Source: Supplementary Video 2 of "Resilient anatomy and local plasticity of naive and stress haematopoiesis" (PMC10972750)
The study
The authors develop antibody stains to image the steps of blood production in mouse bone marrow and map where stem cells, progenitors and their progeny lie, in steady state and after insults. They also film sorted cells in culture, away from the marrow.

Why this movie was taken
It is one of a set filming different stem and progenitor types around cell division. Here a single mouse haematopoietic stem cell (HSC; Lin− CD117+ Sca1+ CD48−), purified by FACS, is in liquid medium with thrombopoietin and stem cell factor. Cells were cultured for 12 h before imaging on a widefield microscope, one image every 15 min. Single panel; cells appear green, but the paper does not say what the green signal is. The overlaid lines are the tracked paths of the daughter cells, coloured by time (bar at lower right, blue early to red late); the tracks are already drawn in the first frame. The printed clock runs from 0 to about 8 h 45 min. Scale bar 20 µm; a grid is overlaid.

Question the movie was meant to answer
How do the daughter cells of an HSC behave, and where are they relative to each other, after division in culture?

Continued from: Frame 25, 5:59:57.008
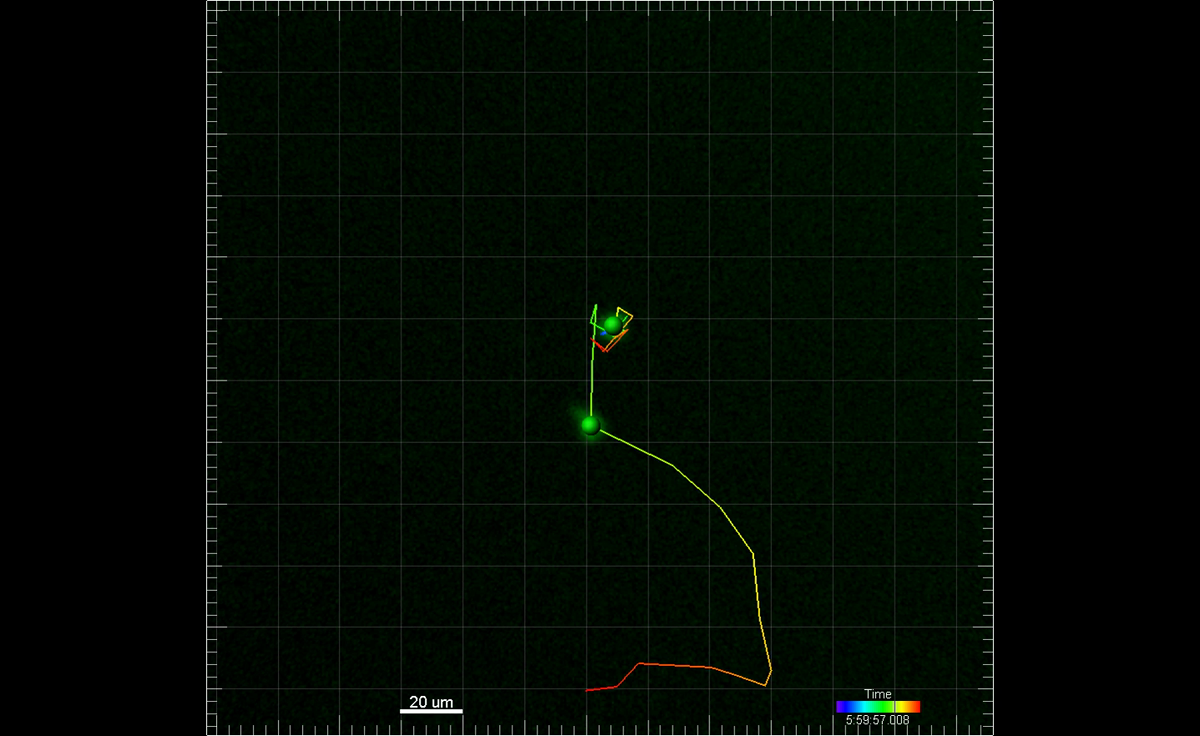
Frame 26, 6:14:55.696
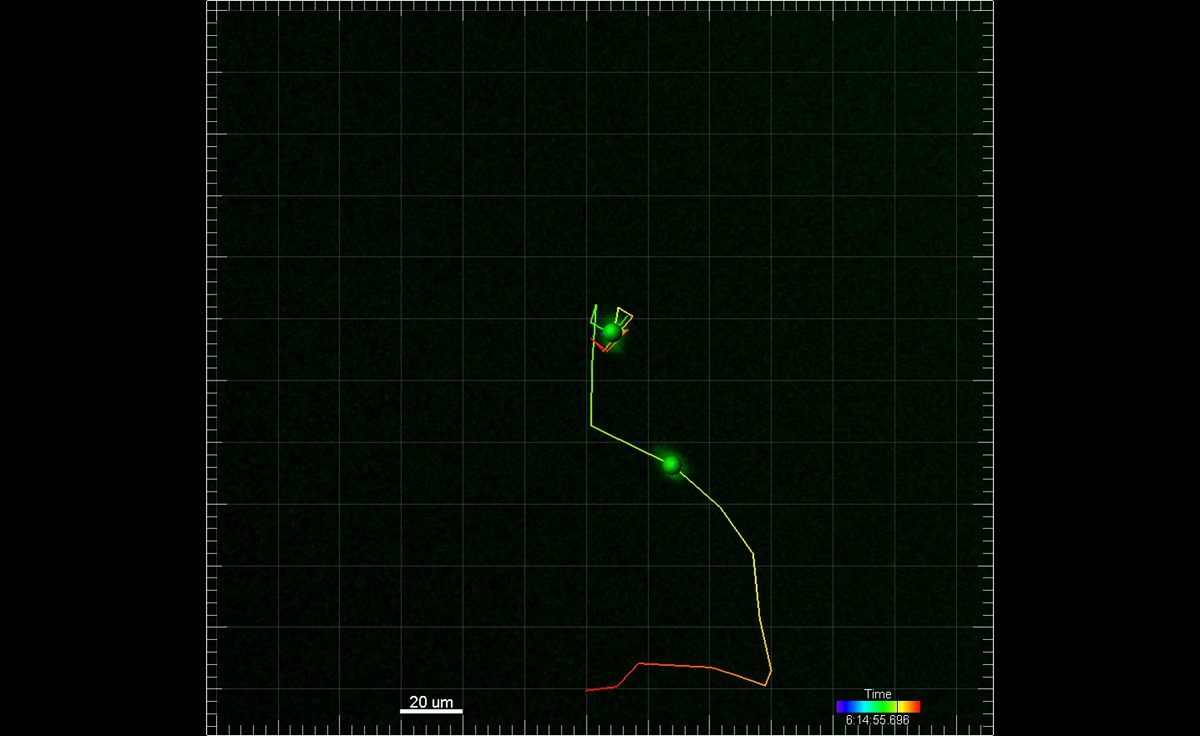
The mobile daughter speeds up and turns: she covers about 29 µm in 15 min, or 2 µm/min at least, up from 1.3, after veering roughly 65° from her previous course. Her sister shifts only 2–3 µm and stays in the mother's home area, so their centres are now about 47 µm apart.

The turn weakens a steady current as the cause, since the flow would have to change direction while barely moving the sister. Persistent crawling with a change of heading fits better, though a local current moving an unattached cell remains possible. Before this step her glow extended on the side opposite her new heading, as a trailing tail would after she repolarised. It now reaches faintly past the marker both ahead and behind, consistent with an elongated cell, but marker offset still limits this reading.

The sisters show no sign of staying together. Their difference in motility could reflect unequal inheritance, unequal adhesion or chance.

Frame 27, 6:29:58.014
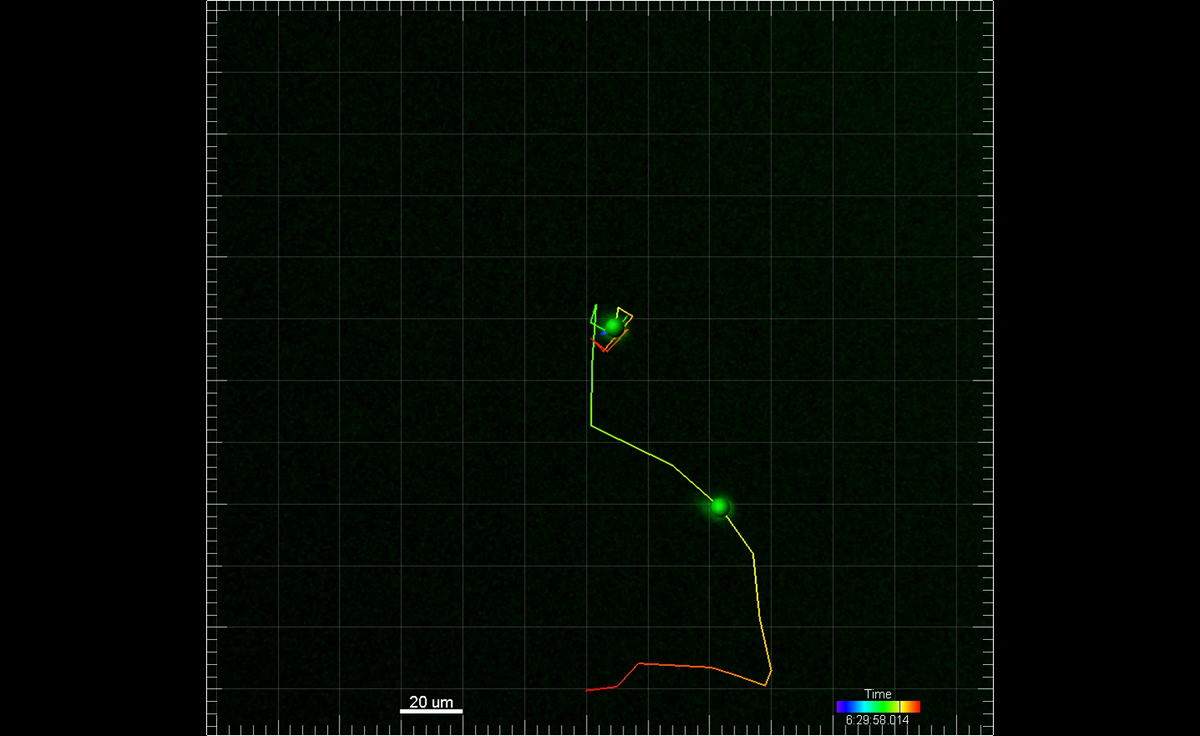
The mobile daughter keeps travelling away on nearly the same heading, slowing from about 2 to 1.4 µm/min: she covers 20–21 µm and bends her course by only about 15°. Her sister shifts about 2 µm, within the mother's home area, so their centres are now about 68 µm apart, more than eight cell diameters.

Four successive long steps with one sharp turn suggest persistent migration, in which a cell keeps its front and rear for a while and repolarises occasionally. Actin-driven crawling would explain this. Her glow again lies mainly toward her rear flank, as a trailing tail would, though marker offset could still produce it. A local current carrying a loose cell also remains possible.

With this much space between them, contact with her sister is unlikely to be guiding either cell. The medium supplies both with thrombopoietin and stem cell factor, so a difference in their adhesion or polarity is a plausible cause, but neither is measured here.

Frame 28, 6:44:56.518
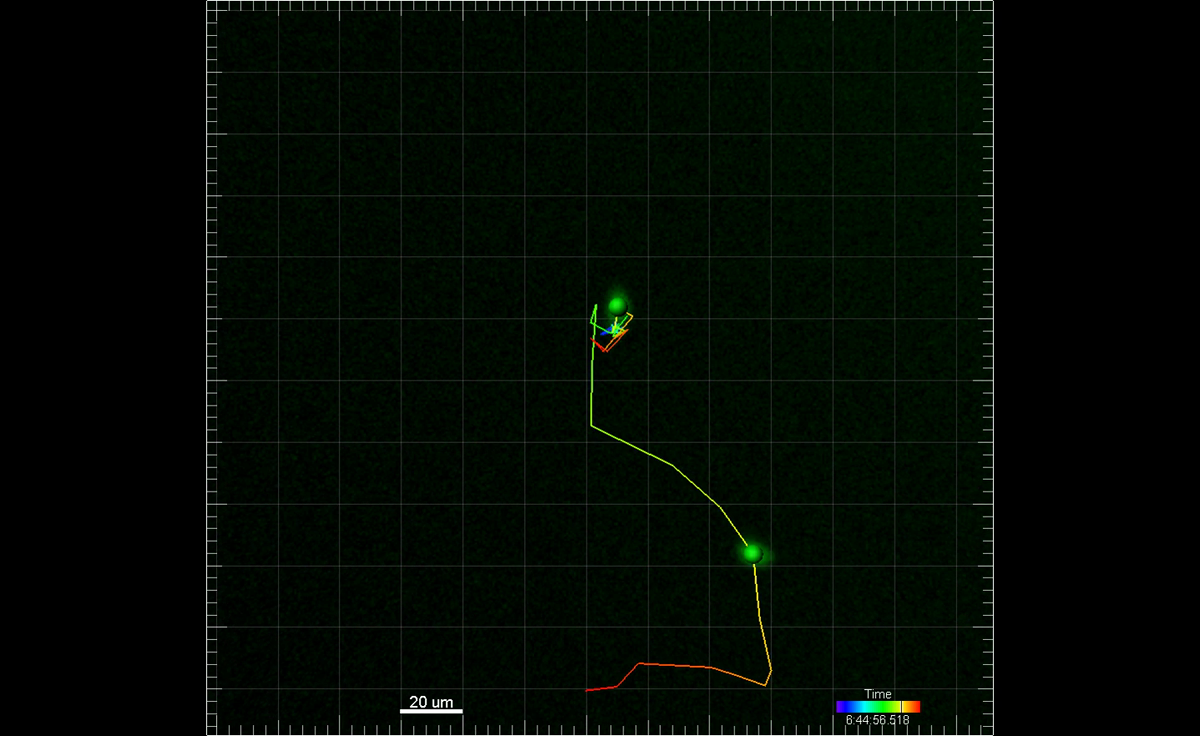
The mobile daughter keeps migrating while her sister stirs again. The mobile cell covers 18–19 µm, about 1.2 µm/min, and her course bends another 14° or so in the same sense as before. This makes a smooth arc rather than a fresh turn, as expected of a crawling cell whose actin-rich front drifts gradually instead of collapsing and reforming.

The other sister shifts 6–7 µm, up from about 2, to the edge of the mother's home area. She is therefore not immobile, but one such step resembles the mother's jostling rather than the start of travel. The sisters move about 130° apart, which again rules out one uniform current; their centres are now about 91 µm apart.

The mobile daughter's glow has switched from her rear flank to her forward flank without a sharp turn, which weakens my trailing-tail reading. Marker offset explains it more simply, so her persistence rests on the path, not on visible polarity.

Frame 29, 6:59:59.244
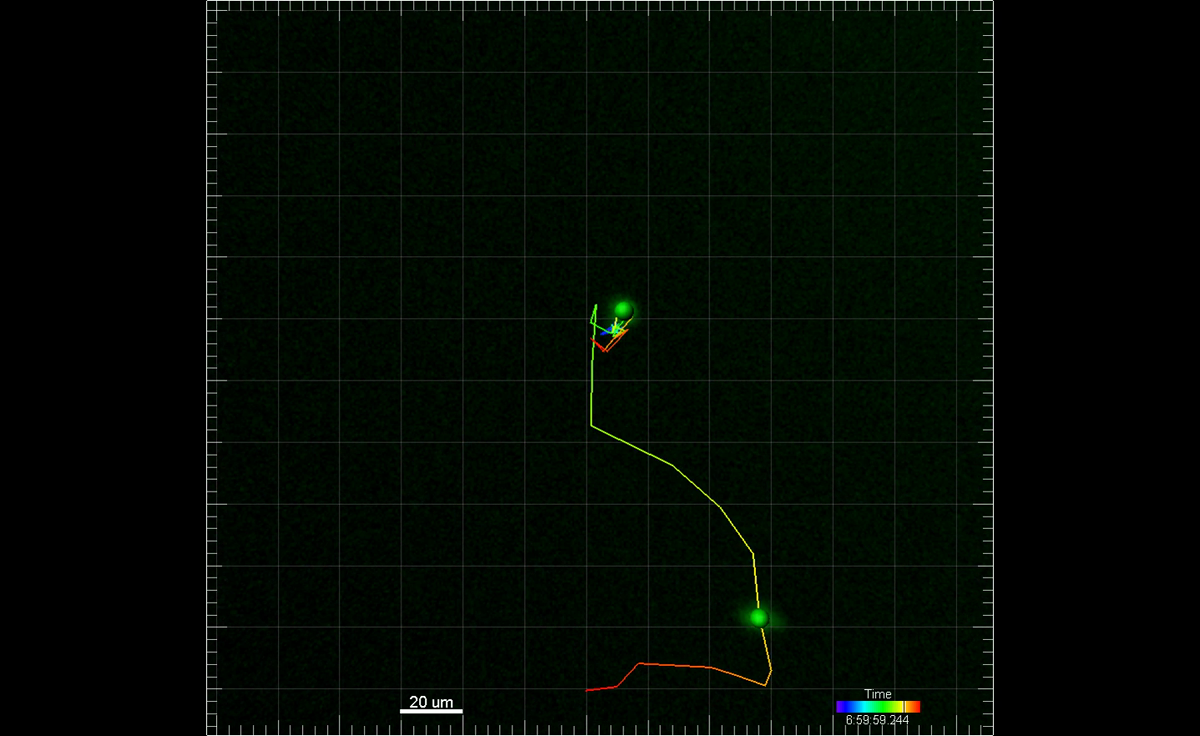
The mobile daughter keeps migrating at a steady pace while her sister goes quiet again. She covers about 21 µm, or 1.4 µm/min, and bends about 30° in the same sense as the two previous turns, twice as sharply as either. A crawling cell could do this if its actin-rich front kept reorienting to one side without collapsing. A curving local current carrying a loose cell would leave a similar arc, so the path alone does not prove crawling.

Her glow now spreads to both flanks, across the direction of travel rather than along it. She is therefore not visibly stretched front to rear, which further weakens the trailing-tail reading. A broad, flattened cell or defocused signal could explain it.

The sister shifts only 2–3 µm and stays near the edge of the mother's home area, so her larger previous step did not begin sustained travel. The sisters' centres are now about 109 µm apart, with no sign of attraction between them; their fates remain unmeasured.

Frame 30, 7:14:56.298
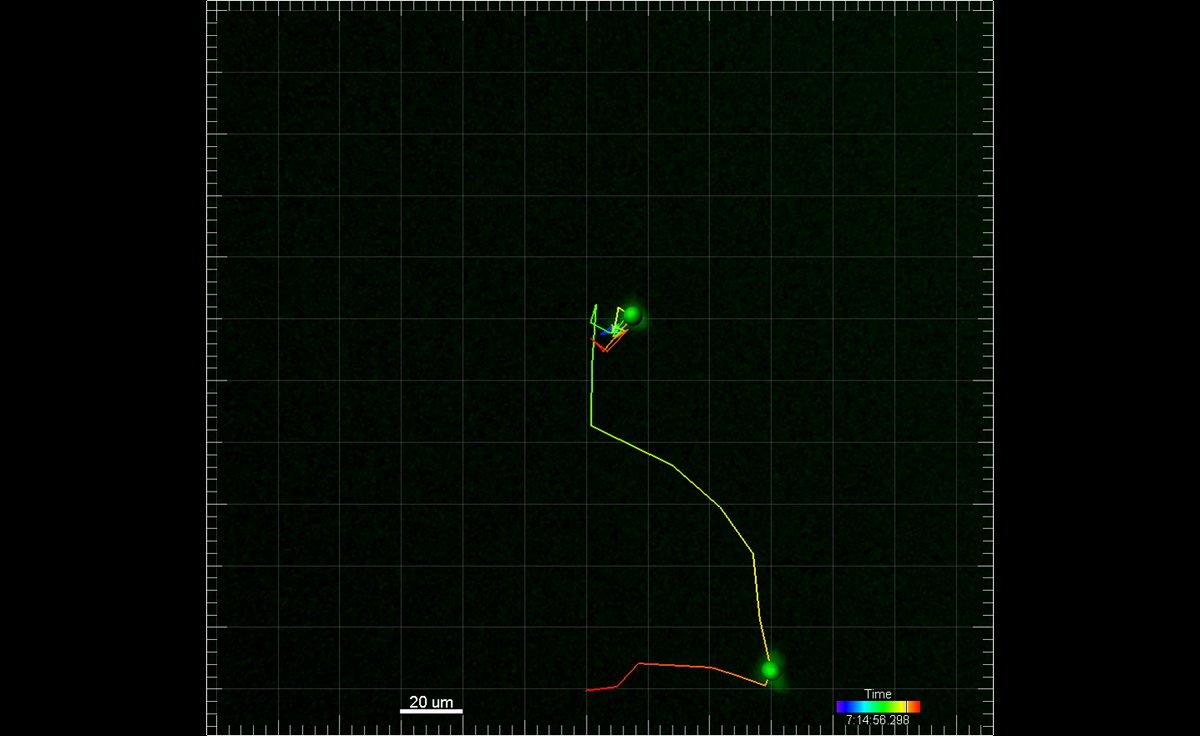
The mobile daughter is still migrating, but the one-sided curve of her path has ended. She covers about 17 µm, or 1.2 µm/min, almost straight on, veering only about 6° and in the opposite sense to the three previous bends. This weakens my suggestion that her front kept reorienting to one side. A crawling cell whose heading wanders at random, with occasional runs of turns in the same sense, fits better, and so would a local current that has straightened.

Her glow, spread across her path 15 min ago, now lies roughly along it, both ahead and behind. She may have elongated again, but her speed barely changed as this pattern reoriented, so it tells little about how she moves.

Her sister shifts only about 3 µm, still jostling near the mother's home area. Their centres are now about 124 µm apart. After seven long steps over 1 h 45 min, the difference in motility looks sustained rather than momentary, though with one pair it could still be chance.

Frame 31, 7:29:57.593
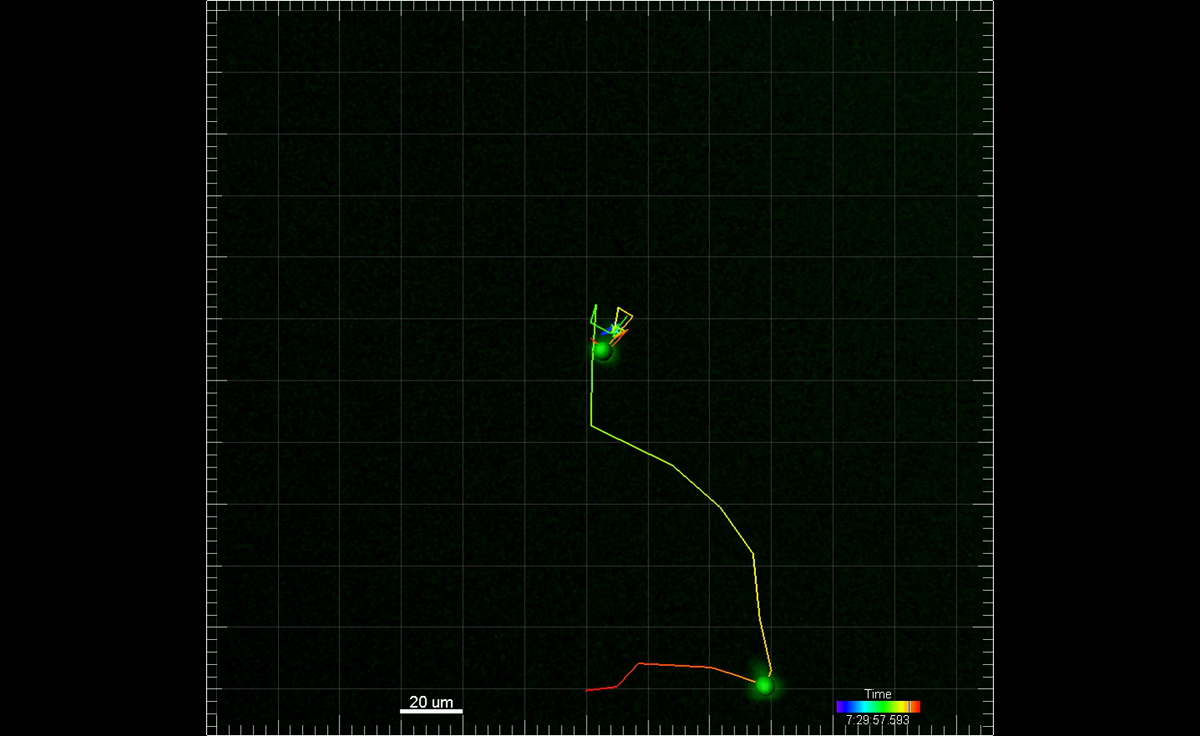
The sisters' motility reverses for this interval: the mobile daughter nearly stalls while her quieter sister makes her longest step since division. The mobile cell covers only about 5 µm, or 0.4 µm/min, down from 1.2, and bends about 30°, back in the sense of her earlier arc. A crawling cell often slows like this as its actin front weakens and reorients, and the drawn path ahead suggests a new heading.

Her sister moves about 15 µm, or 1 µm/min, across the mother's home area to its opposite side. She can therefore move almost as fast as her sibling, so my earlier contrast in motility is better read as a difference in persistence than in capacity. The two steps run within about 20° of each other, so a shared current could contribute, though the nearly threefold difference in distance needs unequal attachment or local flow.

Their centres are about 120 µm apart, the first slight narrowing since separation, but too small to suggest attraction.

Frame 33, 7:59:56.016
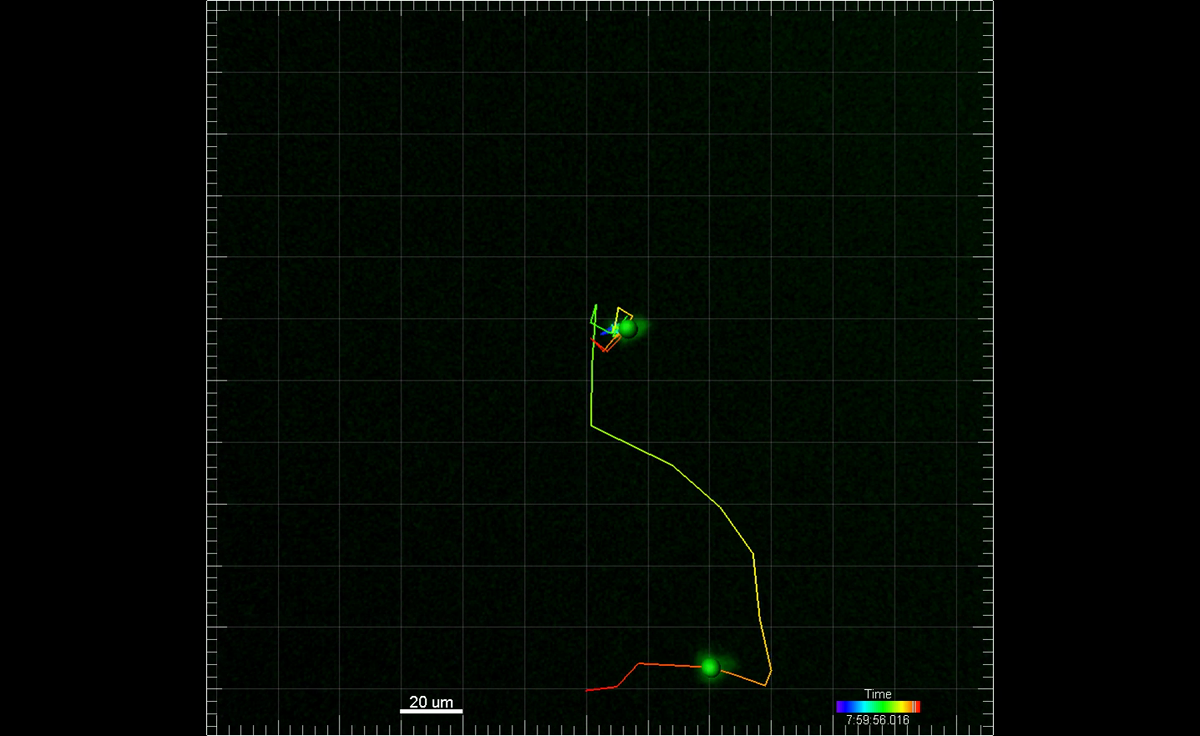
The mobile daughter leaves her stall on a new heading, while her sister turns back into the mother's home area. The mobile cell veers about 85°, in the same sense as her earlier arc, then holds a straight line, covering roughly 11 and then 7–8 µm. Slowing, turning and setting off again is what a crawling cell does when its actin-rich front collapses and reforms elsewhere, though she is slower than before, at 0.5–0.8 µm/min. Her glow now trails her in both images, but its earlier shifts make it a poor guide to polarity.

Her sister takes two steps of 5–6 µm and undoes most of her previous long one. That excursion was therefore not the start of travel, which supports a difference in persistence, or in anchorage to the dish.

The sisters head about 120° apart, so no uniform current moves both now. Their separation shrinks to about 113 µm because the mobile cell's new course, some 45–55° off the line to her sister, carries her obliquely nearer. The sister herself moves mostly sideways and slightly away, so this is not visible attraction.

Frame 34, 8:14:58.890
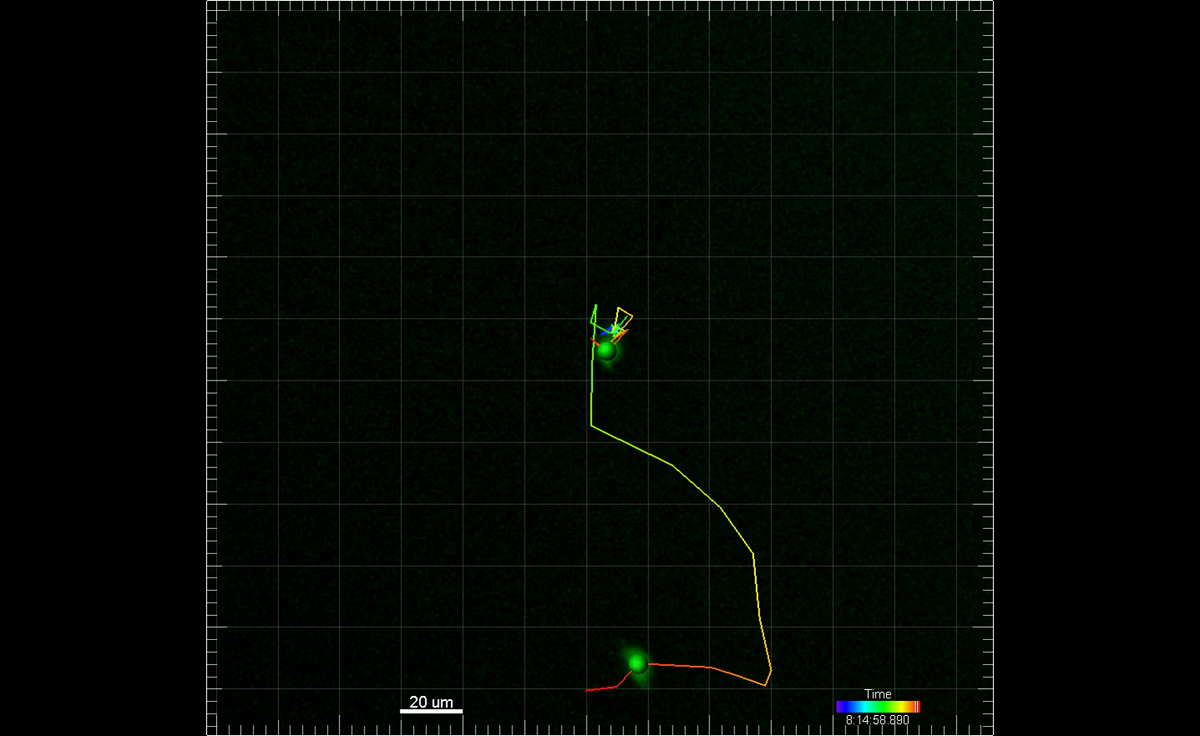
The mobile daughter regains her full pace after the slow reorientation. She covers about 23 µm, or 1.5 µm/min, her longest step since the 29 µm one, and bends only about 13° from her last course. A stall, a sharp turn and then acceleration on the new heading is what a crawling cell does when it repolarises and its new actin-rich front strengthens. Her glow now reaches past the marker on two opposite flanks, mostly across her path, so it does not reveal that front.

Her sister steps about 10 µm back to nearly the spot she reached at 7:30. She is shuttling across one small area, so she can move but keeps reversing, which again suggests poor persistence or partial anchorage. Their headings differ by about 50°, so a shared current could contribute but cannot explain both moves alone.

Their separation falls to about 102 µm. Both contribute, but neither heads straight for the other, so attraction remains unsupported.

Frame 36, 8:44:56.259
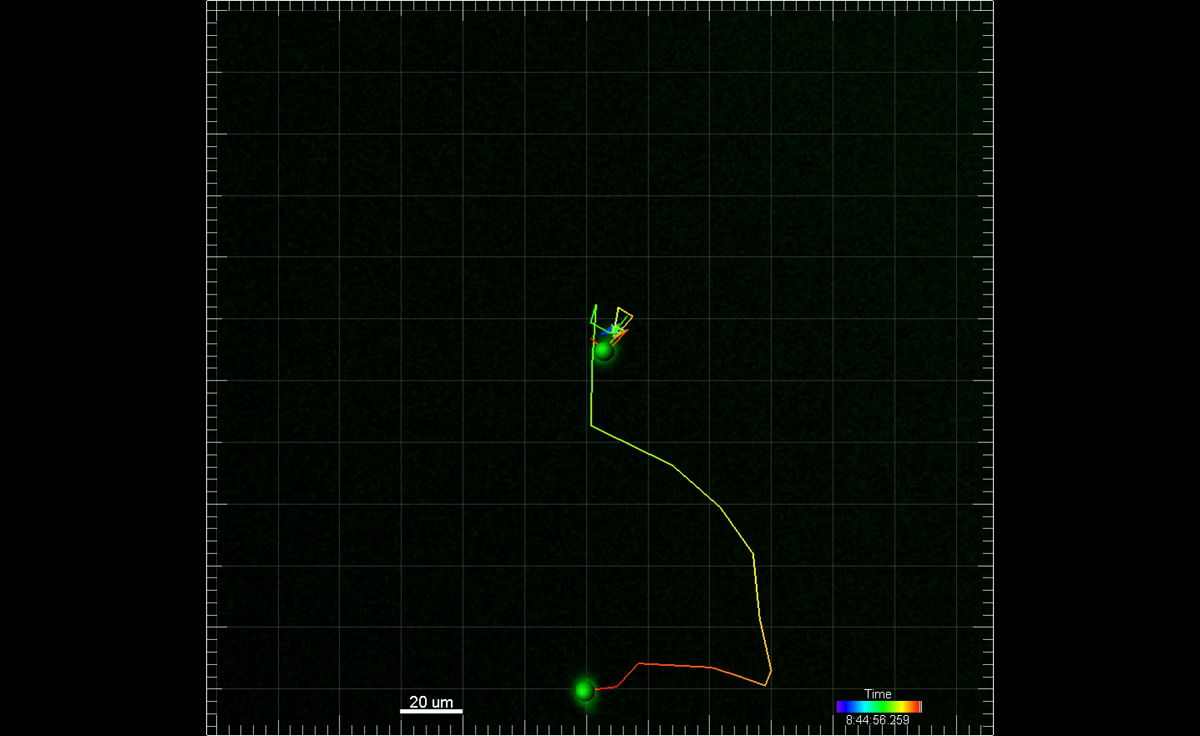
The mobile daughter keeps exploring but slows from 1.5 to about 0.7 µm/min. She takes two steps of 10–11 µm, veering about 50° against the sense of her earlier arc, then turning back by about 40° toward her former heading. Such zigzags fit a crawling cell whose actin-rich front repeatedly reorients, with no fixed guidance cue.

Her sister makes an outing of 6–7 µm and returns to within about 1 µm of her start. She reverses as the undivided mother did, but roams more widely: her steps since division average about 5 µm, against about 3 µm for the mother. The sisters' second steps run about 130° apart, so uniform flow cannot drive both, although weak anchorage and local currents remain possible.

Their separation widens from 102 to about 112 µm, then stays near 110. The earlier narrowing therefore did not lead to reunion. Almost four hours after division, the sisters have neither stayed together nor visibly divided again. One has travelled about 225 µm along her path and lies about 115 µm from the birthplace, while the other stays near it, but a single pair without fate markers cannot show asymmetric fate, nor what marrow stroma would permit.

